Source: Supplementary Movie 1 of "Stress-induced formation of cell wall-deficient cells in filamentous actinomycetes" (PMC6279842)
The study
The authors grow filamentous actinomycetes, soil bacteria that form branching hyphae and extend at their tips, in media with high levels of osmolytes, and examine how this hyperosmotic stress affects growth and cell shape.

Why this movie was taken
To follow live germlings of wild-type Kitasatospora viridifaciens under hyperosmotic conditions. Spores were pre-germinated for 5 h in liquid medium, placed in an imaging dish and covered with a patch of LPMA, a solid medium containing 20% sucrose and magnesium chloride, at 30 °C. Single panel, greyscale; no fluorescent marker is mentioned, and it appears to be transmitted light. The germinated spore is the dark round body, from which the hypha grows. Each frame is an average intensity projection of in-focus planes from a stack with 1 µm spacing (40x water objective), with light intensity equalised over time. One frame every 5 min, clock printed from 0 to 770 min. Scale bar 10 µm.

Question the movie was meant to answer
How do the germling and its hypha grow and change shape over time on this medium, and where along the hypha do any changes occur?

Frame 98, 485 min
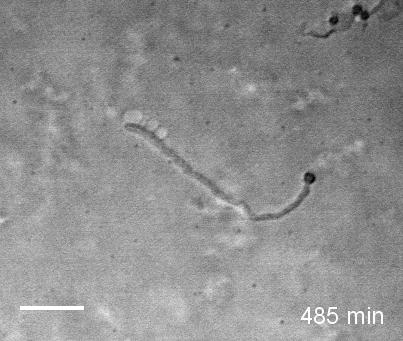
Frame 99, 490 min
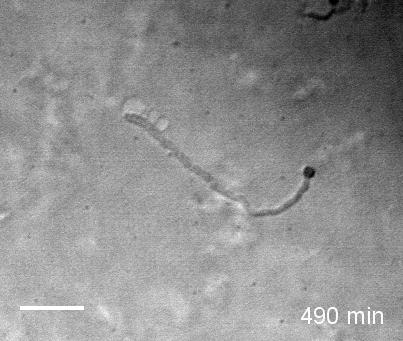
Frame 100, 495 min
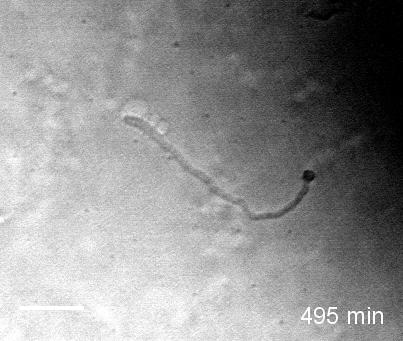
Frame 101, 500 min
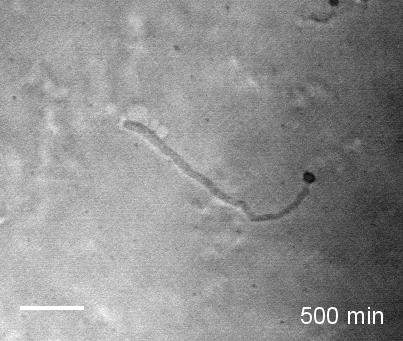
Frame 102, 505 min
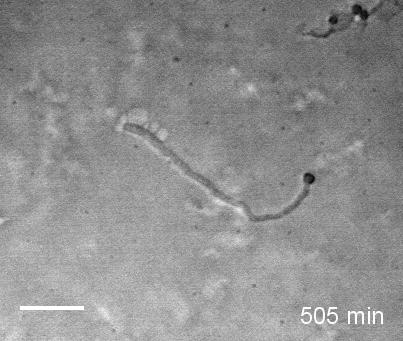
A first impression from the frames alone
Round, pale, probably wall-deficient bodies are extruded from the young tip region of a wild-type hypha. Seen: from about 420-425 min small bodies appear beside the apex and about 5 µm behind it. They round up, reach up to 3-3.5 µm (wider than the roughly 0.9 µm hypha), and persist for hours without visibly bursting, while the older hypha keeps its width and bends. Known: sucrose can protect wall-less cells, and this species is reported to make S-cells under hyperosmotic stress. Inference: cytoplasm bounded by membrane with little wall leaves through weakened apical wall, without added enzyme or antibiotic. This is the most striking change in a system whose wall is expected to stay tubular.

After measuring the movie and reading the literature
Sugar-stressed bacterial filaments push out round bodies
In very sugary medium a soil bacterium's filament stops lengthening and round bodies bulge out beside its tip, which is the wall-deficient "S-cell" release that the source paper already reports from this same movie.

What this movie cannot show comes first: it has no stain for membrane, DNA or wall, no dilution step and no unstressed control, so the nature of the bodies and how they get out are untested in it.

What is seen is clear. In the one followed hypha of Kitasatospora viridifaciens (1 of 1), two pale blebs stand at the apex at 425 min and a fainter third about 4 µm behind it. They round up and enlarge to about 2 µm by 475 min and about 3 µm by 545 min. Brightness beside the last 5 µm rises from 4-8 to 21 units while the shaft behind stays at 5-11. The tip had stalled about 20-25 min before and regrew from about 540 min. The largest body lasts to the end, but another flattens, so not all persist.

Some measurements went against a tidy account. The opposite flank also brightened and its thresholded area grew, so it fails as a control; that the bodies sit on one flank rests on the images alone. In Supplementary Movie 2, 3 of 4 tips carry a round body, giving 4 of 5 tips in all. There the bodies sit at or beside the ends, and by eye the leading tip was still advancing shortly before, so the prior stall is seen in 1 of 2 leading hyphae. The corner germlings are out of focus and not counted.

S-cell extrusion remains the best explanation, about 93%. It rests largely on the paper's other experiments: membrane and DNA stains, patchy wall label, electron micrographs and a 60% loss of viability in water. Those cells are older and larger than these bodies, so carrying their properties over is inference. Exit through weakened wall is the authors' hypothesis as well. Droplets, DNA-free vesicles, walled swellings and focus effects fit less well.

The finding is the source paper's own central result. The movie legend gives the time, 425 min; Fig. 4a prints these frames, with two arrows at the apex at 425 min and three at 545 min, two of them behind the apex; the text describes arrest, extrusion and regrowth. The nearest other paper opened, on Streptomyces coelicolor under sucrose, cites S-cells as established. What is left is one early bleb behind the apex in a single hypha, which is too little to call new. The observation is real, its interpretation is supported only in part by this movie, and it scores low as a discovery.

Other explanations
1. DNA-free membrane vesicles (about 4%): sizes overlap, and no DNA stain in this movie. Against: isolated S-cells contain DNA; untested for these bodies.
2. Gas or medium droplets, or a gap under the patch (about 2%): would fit pale contrast and one flank. Against: growth over an hour at the young end, and 3 of 4 tips in Movie 2 with grey bodies. The failed lower-flank control does not help to exclude this.
3. Walled swellings or branches (under 1%): real branches here are narrow, dark and elongating.
4. Focus or illumination artefact (under 1%): the light fault at frames 99-101 starts over an hour after onset; near-flank brightness rises only where the bodies are.

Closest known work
PMC6279842, the source (opened): same event, same movie, same interpretation. Left as new: only that a bleb 4 µm behind the apex is already present at 425-430 min, in one hypha.
PMC12402492 (selected passages opened): wall-deficient cells of Streptomyces coelicolor under sucrose; it cites the source for S-cells, and vesicles from hyphal tips of S. venezuelae under wall stress (Frojd and Flardh 2019, not opened). Different species and a genetic question.
PMC13238533 (abstract opening only): flavonoids induce such cells in S. coelicolor.

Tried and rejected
Threshold area on the upper and lower flank: the lower flank rose too, so it is not used as evidence. Outer-band brightness control: failed at frames 86-92 and 102-108. Automatic tip tracking before about frame 80 jumped to background objects, so the early speed is by eye. Fusion of two bodies at frames 97-98: unproven. Corner germlings: grey patches near one tip from about 105-135 min and round bodies later, but out of focus and exit unresolved, so not counted. Duplicate frames: none.

